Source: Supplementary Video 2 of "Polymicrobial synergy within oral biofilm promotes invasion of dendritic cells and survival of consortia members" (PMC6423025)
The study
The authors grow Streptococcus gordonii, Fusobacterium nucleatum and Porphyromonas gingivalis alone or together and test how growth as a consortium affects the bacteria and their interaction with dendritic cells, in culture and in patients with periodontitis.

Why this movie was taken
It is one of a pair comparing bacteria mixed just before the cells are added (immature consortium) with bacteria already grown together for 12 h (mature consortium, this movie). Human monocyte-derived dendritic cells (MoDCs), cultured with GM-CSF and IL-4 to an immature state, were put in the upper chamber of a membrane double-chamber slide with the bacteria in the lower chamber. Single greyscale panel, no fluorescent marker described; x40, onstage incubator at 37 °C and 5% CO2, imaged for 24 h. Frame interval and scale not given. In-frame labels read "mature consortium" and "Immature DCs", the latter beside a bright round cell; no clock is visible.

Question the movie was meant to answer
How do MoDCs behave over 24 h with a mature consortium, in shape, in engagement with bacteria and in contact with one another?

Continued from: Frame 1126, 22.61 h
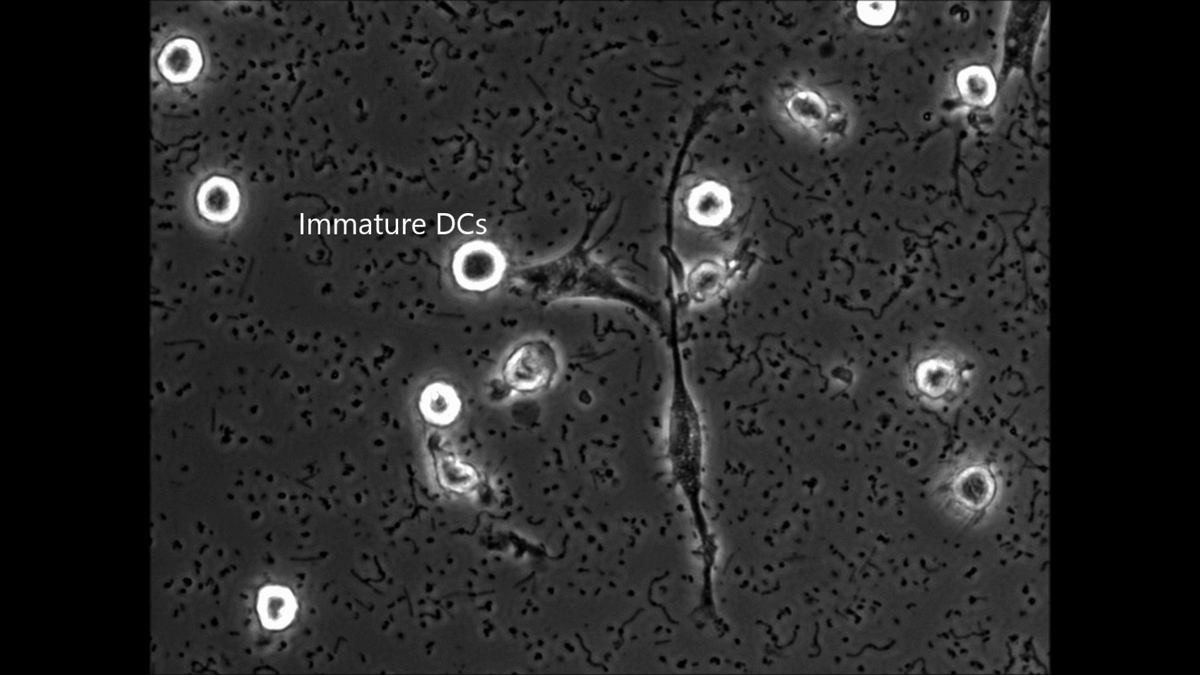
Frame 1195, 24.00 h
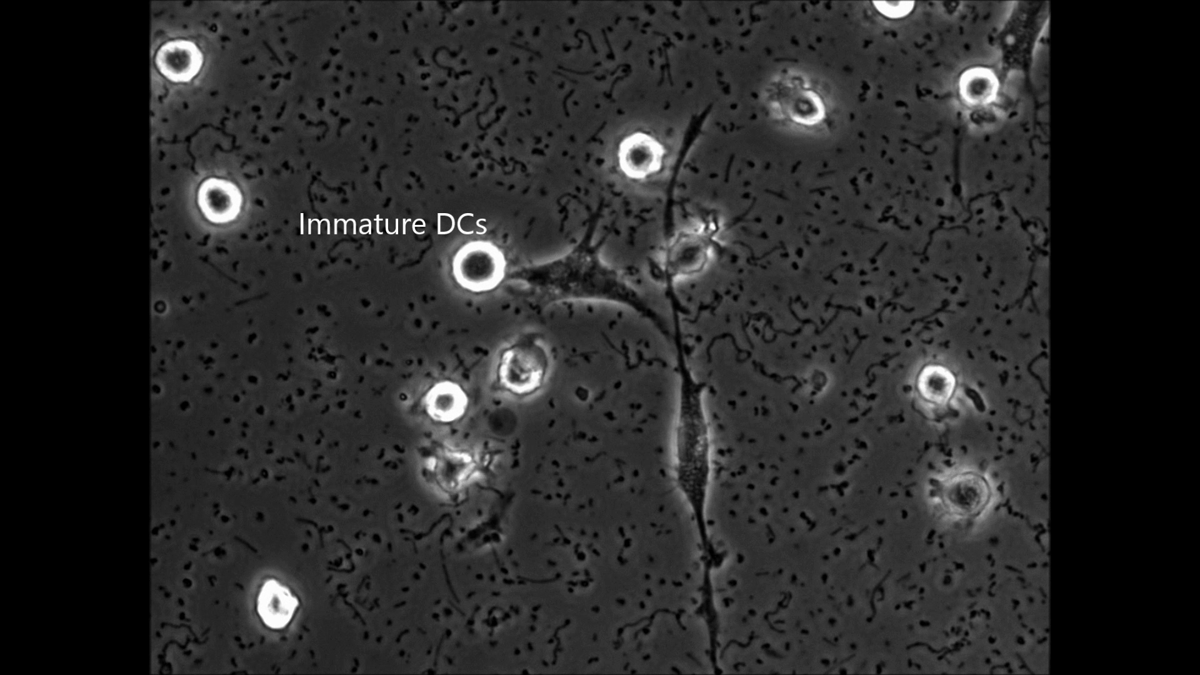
The first spread MoDC ends the movie still extending along its long axis. A faint lobe spreads from its lower foot onto new ground at 22.83 to 23.08 h, then a continuous process fills that path by 23.32 h and leaves the view. Here a thin leading edge probably adheres first and the shaft thickens into it afterwards; at 16 to 17 h, by contrast, the process mainly refilled a foot already in place. A small loop at the neck of its body, seen at 23.54 to 23.76 h, is gone by 24.00 h, consistent with transient ruffling.

The irregular MoDC throws arms across the shaft, branches away at 23.54 h, then settles over it with shorter projections, while the bright round cell crosses to the shaft's other side. Local crawling with weak adhesion still fits best. The triangle keeps its junction and draws in its upper spikes. The lower-right cell stays dim and spiky but gains no axis, whereas the vacuolated cell only ruffles, so its spreading is unproven.

Over 24 h, three MoDCs become stably dendritic. One pair stays joined, and a round cell keeps company with the upper-right spread cell without spreading, but most cells remain round and no large cluster forms. Uptake and maturation remain unproven, and the bacteria show no clear depletion.

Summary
Dendritic cells sense microbes, then rebuild actin and adhesions to sample their surroundings and change shape. Here that response was strongly uneven. At 0 h most MoDCs were compact and round among dispersed bacterial dots, chains and filaments. One cell with a thick process flattened by about 1.2 to 1.5 h, became a spindle by about 3.3 h and kept that axis to 24 h, growing from about three to eleven round-cell diameters while its tips forked, ruffled and re-extended. A second cell, at the upper right, spread by about 2.5 h and later carried long thin processes; a round cell came to rest on its margin at about 6 h and stayed with it. Another round cell, beside the spindle from about 2.6 h, spread between about 6.0 and 8.6 h and remained joined to it. Other cells protruded and retracted without a lasting axis. One irregular cell repeatedly probed and crossed the spindle's shaft from about 15 h, probably with weak adhesion. Most cells were still round at 24 h, and bacterial cover did not fall (about 10% of the field away from bright cells at the start, 11 to 12% later).

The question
The movie answers this partly. Shape is clearest: three cells became elongated or stellate and most stayed round (0.00, 6.45, 12.54 and 24.00 h). Contact was limited to two long appositions, one with a spreading partner and one with a partner that stayed round; overlap without a molecular junction is possible, other contacts were brief, and no large cluster formed. Engagement with bacteria is unresolved. The dark structure met by the spindle's side arm reshaped every few minutes, seems to have crossed to the opposite flank at about 7 to 8 h and then moved independently to 24 h, so it is probably a motile cell fragment rather than a bacterial clump, and uptake was not shown. The "Mature DCs" label rests here on shape alone. In the companion immature-consortium movie many MoDCs are already flattened near the start, grow long branched processes, and several gather into a cluster by about 18 to 20 h. MoDC clustering often accompanies maturation in other work (PMC6783514), so the weaker spreading and clustering here fits a muted response. But bacteria cover only about 2% of that field, its cells start flatter, and each condition is one field without a bacteria-free control, so consortium maturity cannot be separated from bacterial density or cell state.

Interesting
Neighbouring MoDCs under the same lawn either spread stably or stayed round for 24 h. This could reflect subsets, differing bacterial load, suppression by P. gingivalis, which can disable DC maturation (PMC8954744), or poor viability. The split is clear, but its cause is unknown. Fluorescent bacteria, a viability dye and live CD83/CD86 staining in the same cells, with matched bacterial density and a bacteria-free control, would test it.

The central cell spread only after about three hours against an already spread partner, yet the round cell at the upper right lay beside its spread partner for about 18 hours without spreading. Contact alone is therefore not enough, though contact or local substrate cues might still help. Confidence is low, from two pairs. Micropatterned pairs versus single cells, with integrin or ICAM-1 blocking, would help; membrane dyes would separate junction from overlap.

The spindle re-extended its lower end in two ways: it refilled a pale foot left in place (16.3 to 17.0 h), and later a thin lobe advanced onto new ground before a thicker process filled it (22.8 to 23.3 h). Attached membrane may guide shaft growth in both. I am fairly sure of the sequences and unsure of the mechanism. Imaging actin, microtubules and paxillin together, with Rac or microtubule inhibition, would test it.

